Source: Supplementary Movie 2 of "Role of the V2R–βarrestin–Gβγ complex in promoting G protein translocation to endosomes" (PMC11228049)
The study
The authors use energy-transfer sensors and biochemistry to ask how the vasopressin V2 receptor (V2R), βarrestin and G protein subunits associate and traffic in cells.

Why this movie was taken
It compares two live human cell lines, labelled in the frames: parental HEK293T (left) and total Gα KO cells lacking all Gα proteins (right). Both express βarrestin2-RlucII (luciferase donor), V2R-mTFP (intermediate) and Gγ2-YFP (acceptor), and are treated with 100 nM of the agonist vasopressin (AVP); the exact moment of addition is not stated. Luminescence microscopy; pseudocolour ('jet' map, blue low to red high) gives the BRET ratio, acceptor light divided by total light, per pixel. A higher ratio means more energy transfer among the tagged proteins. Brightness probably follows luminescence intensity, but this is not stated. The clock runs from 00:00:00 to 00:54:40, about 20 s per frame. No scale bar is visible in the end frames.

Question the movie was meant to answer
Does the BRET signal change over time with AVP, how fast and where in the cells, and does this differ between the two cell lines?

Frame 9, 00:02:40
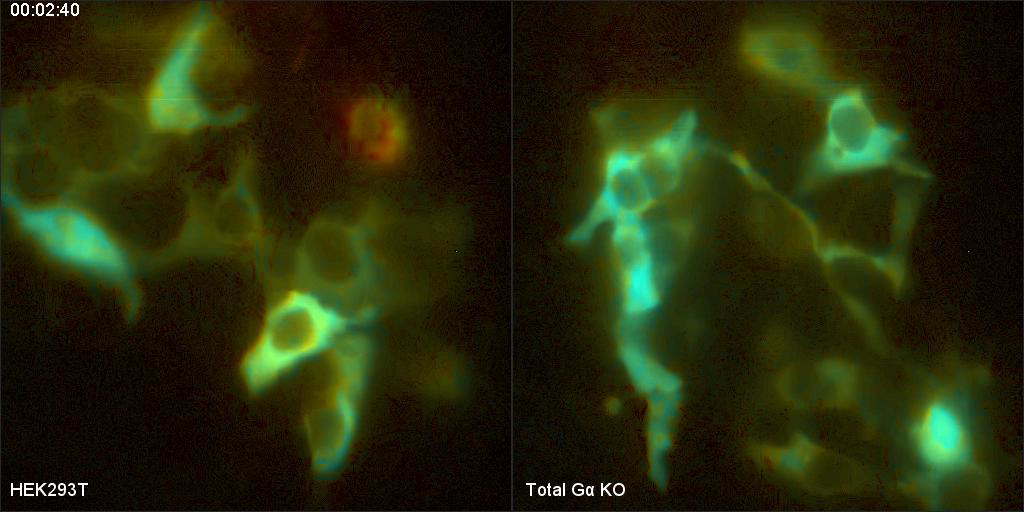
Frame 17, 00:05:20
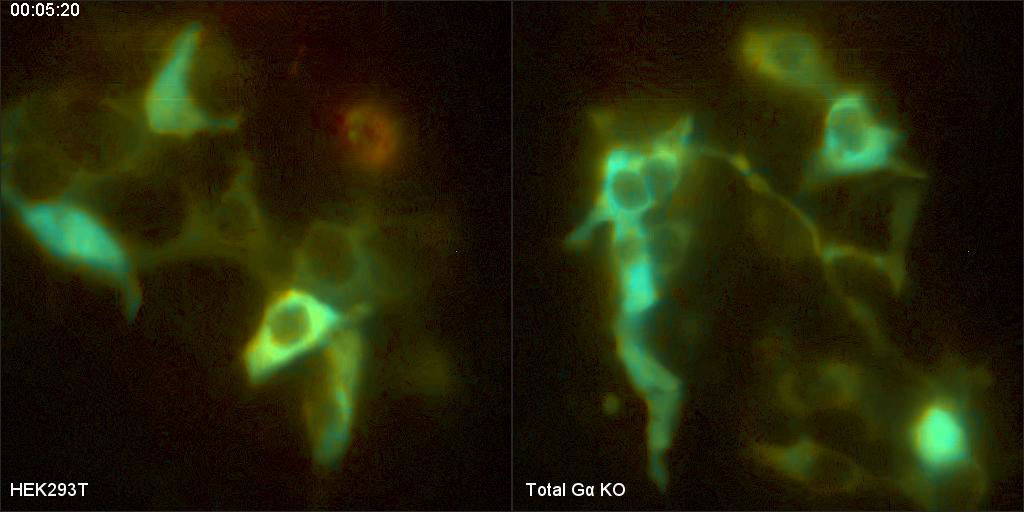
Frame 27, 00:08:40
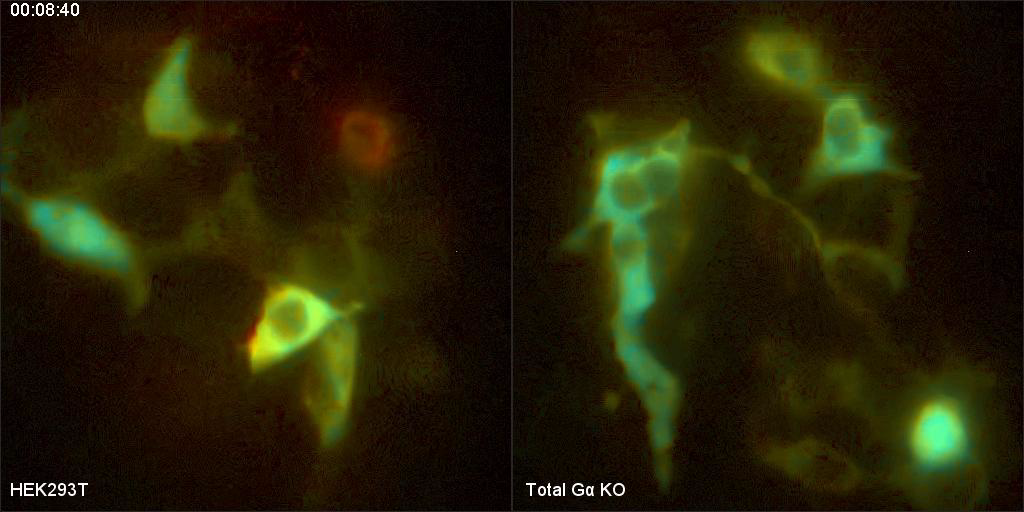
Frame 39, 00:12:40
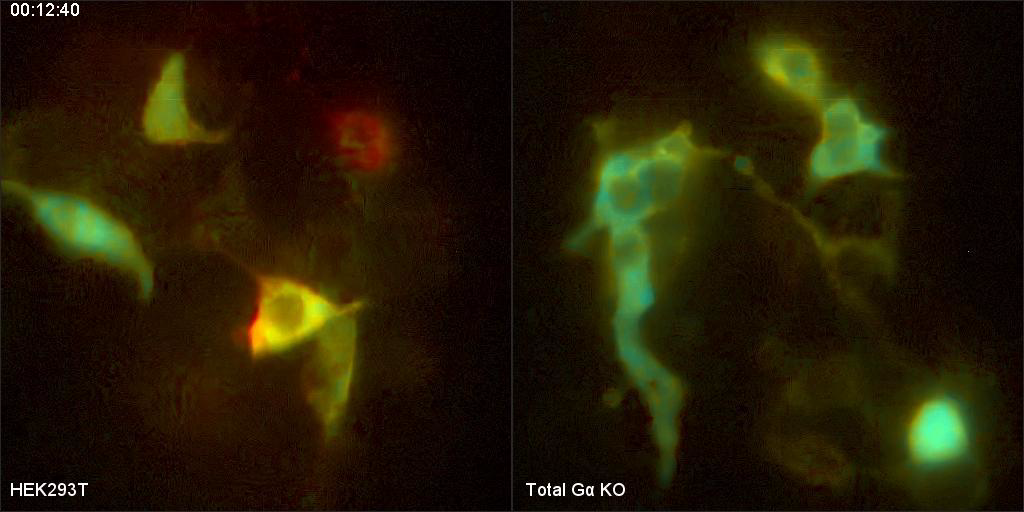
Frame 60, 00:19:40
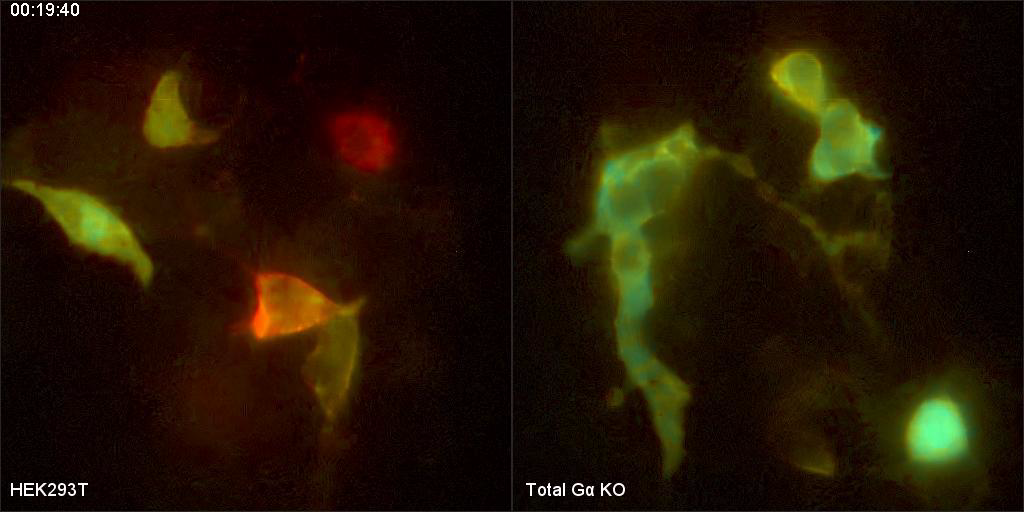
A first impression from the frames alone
Nuclei in the Gα-null column lose contrast during the parental response window, without a ratio burst. Seen: the ovals that stand out as dark nuclei early become less distinct by about 00:12:40 to 00:19:40, while the ratio only creeps. Known: βarrestin2 is normally exported from nuclei, and arrestin can be recruited to some receptors without functional G protein. Inference: cytosolic βarrestin2 may be leaving for the membrane, which would flatten nuclear contrast, while Gγ2 does not join it. That would separate arrestin recruitment from Gγ2 association in one movie. A focus shift or thickening cells could look the same.

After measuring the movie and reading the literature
Some cell nuclei fade, not only in mutants
After hormone treatment the dark nuclei of three of four measured cells lacking Gα proteins become less distinct, but so does the one normal cell that could be measured, so the fading does not show arrestin being recruited without Gγ2 and may be ordinary arrestin recruitment or cells changing shape.

The tests that would decide this cannot be run on these files: no vehicle movie, nuclear dye, raw donor channel, or Gα-null cells with donor plus receptor only. The cause of the fading is therefore untested.

βarrestin2 is largely kept out of nuclei (established knowledge), so cells filled with βarrestin2-luciferase show dark ovals. The first reader saw these fade in Gα-null cells while the ratio crept, and inferred arrestin recruitment without Gγ2.

Seen: nuclear-to-perinuclear light rose in 3 of 4 measurable Gα-null cells (0.46 to 0.57, 0.49 to 0.62, 0.57 to 0.69) and not in the fourth (0.50 to 0.46), all in one field. A fifth, already diffuse, became slightly more distinct. The one measurable parental cell changed more (0.36 to 0.59), so fading is not unique to the mutant, though one cell says little about the parental line; a round parental neighbour kept a dark centre by eye.

Plain defocus predicts blunter edges; by frame 60 they were sharper, although cell D's edges blurred briefly around frames 17-27. Shape change remains a serious rival. Whether cell D contracts depends on the threshold used, and in the parental cell nuclear light itself rose, which arrestin leaving the cytosol does not simply predict.

Movie 1, in parental cells, is a weak control. Nuclei faded by more than 0.05 in 6 of 9 cells with V2R and 3 of 8 without; means +0.117 and -0.002, p 0.017, but p 0.053 without two displaced cells, and cells sharing a panel are not independent. This favours receptor-dependent arrestin movement as a contributor (inference).

The claim that Gγ2 stays out is not supported. This ratio cannot separate arrestin-receptor from arrestin-receptor-Gγ2 contact. In the window the Gα-null ratio rises about as much as donor-only drift in Movie 1, so the movie neither shows nor excludes Gγ2 joining then. Vehicle-controlled plate data in the same line do show an AVP-induced three-part signal (Figs 3d, 5c, 6b), slower than in parental cells.

Arrestin recruitment to V2R without Gα, the core of the inference, is already in the source paper (Fig. 3d), and arrestin recruitment without functional G proteins was shown earlier for other receptors. The nuclear contrast is not discussed there. A delay between arrestin and Gβγ fits 2 of 4 Gα-null cells but is not specific to the mutant. What remains new is a small, non-specific measurement of unknown cause; low interest.

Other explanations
1. Cell shape or thickness change. For: cells change outline and nuclei shift; nuclear light rises in the parental cell; D's footprint shrinks above a fixed level. Against: D's footprint grows above a relative level and the left clump's does not shrink. Main cause 0.35; untested without z information.
2. Focus shift. For: cell E sharpens over these frames and D's edge sharpness dips at frames 17-27. Against: by frame 60 edges of A and D are sharper, opposite to simulated blur. Main cause 0.1.
3. Substrate loss, display compression, haze. For: left-clump light falls 302 to 207 (x10^4 grey levels, frames 9-60). Against: uniform dimming leaves background-subtracted N/C unchanged; Movie 1 cells without V2R dim but have mean change -0.002, though 3 of 8 exceed +0.05. Main cause 0.1.
4. Arrestin entering the nucleus. Against: nuclear light falls in A, C and D. The parental rise fits but has simpler explanations. 0.03.

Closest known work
Nearest: PMC11228049 (source, opened): AVP-induced arrestin recruitment to V2R and the three-part signal in the same total Gα KO line, by plate reader. Same cells and sensors; nuclear contrast is not measured.
PMC5780443 (opened, passages): 'zero functional G' HEK293 cells keep βarr2 recruitment and internalisation. Same principle; in the passages read recruitment is shown for other receptors, V2R for ERK and whole-cell responses; no Gγ2 sensor seen.
PMC4942582 (opened, passages): BRET imaging of βarr2-RlucII moving to membrane and endosomes. Same donor; imaged receptor AT1R, Gα present.
PMC11220067 (not opened, abstract opening only): Gβγ dependence of GRK2/3-mediated arrestin recruitment.
Left as new: only the unpublished measurement that 3 of 4 Gα-null nuclei fade in one field, which is not specific and has no established cause.

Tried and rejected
Two nuclear definitions and jittered tracks, radii and percentiles; defocus simulation; splice check; line profiles; edge/interior test; permutation test on Movie 1 with and without displaced cells. My first Movie 1 comparison used single frames; the jittered multi-frame repeat gives nearly the same mean but a weaker result without the displaced cells. My earlier statement that cell D contracts is withdrawn, because the result depends on the threshold. Donor and acceptor channels were not separated from the compressed display.

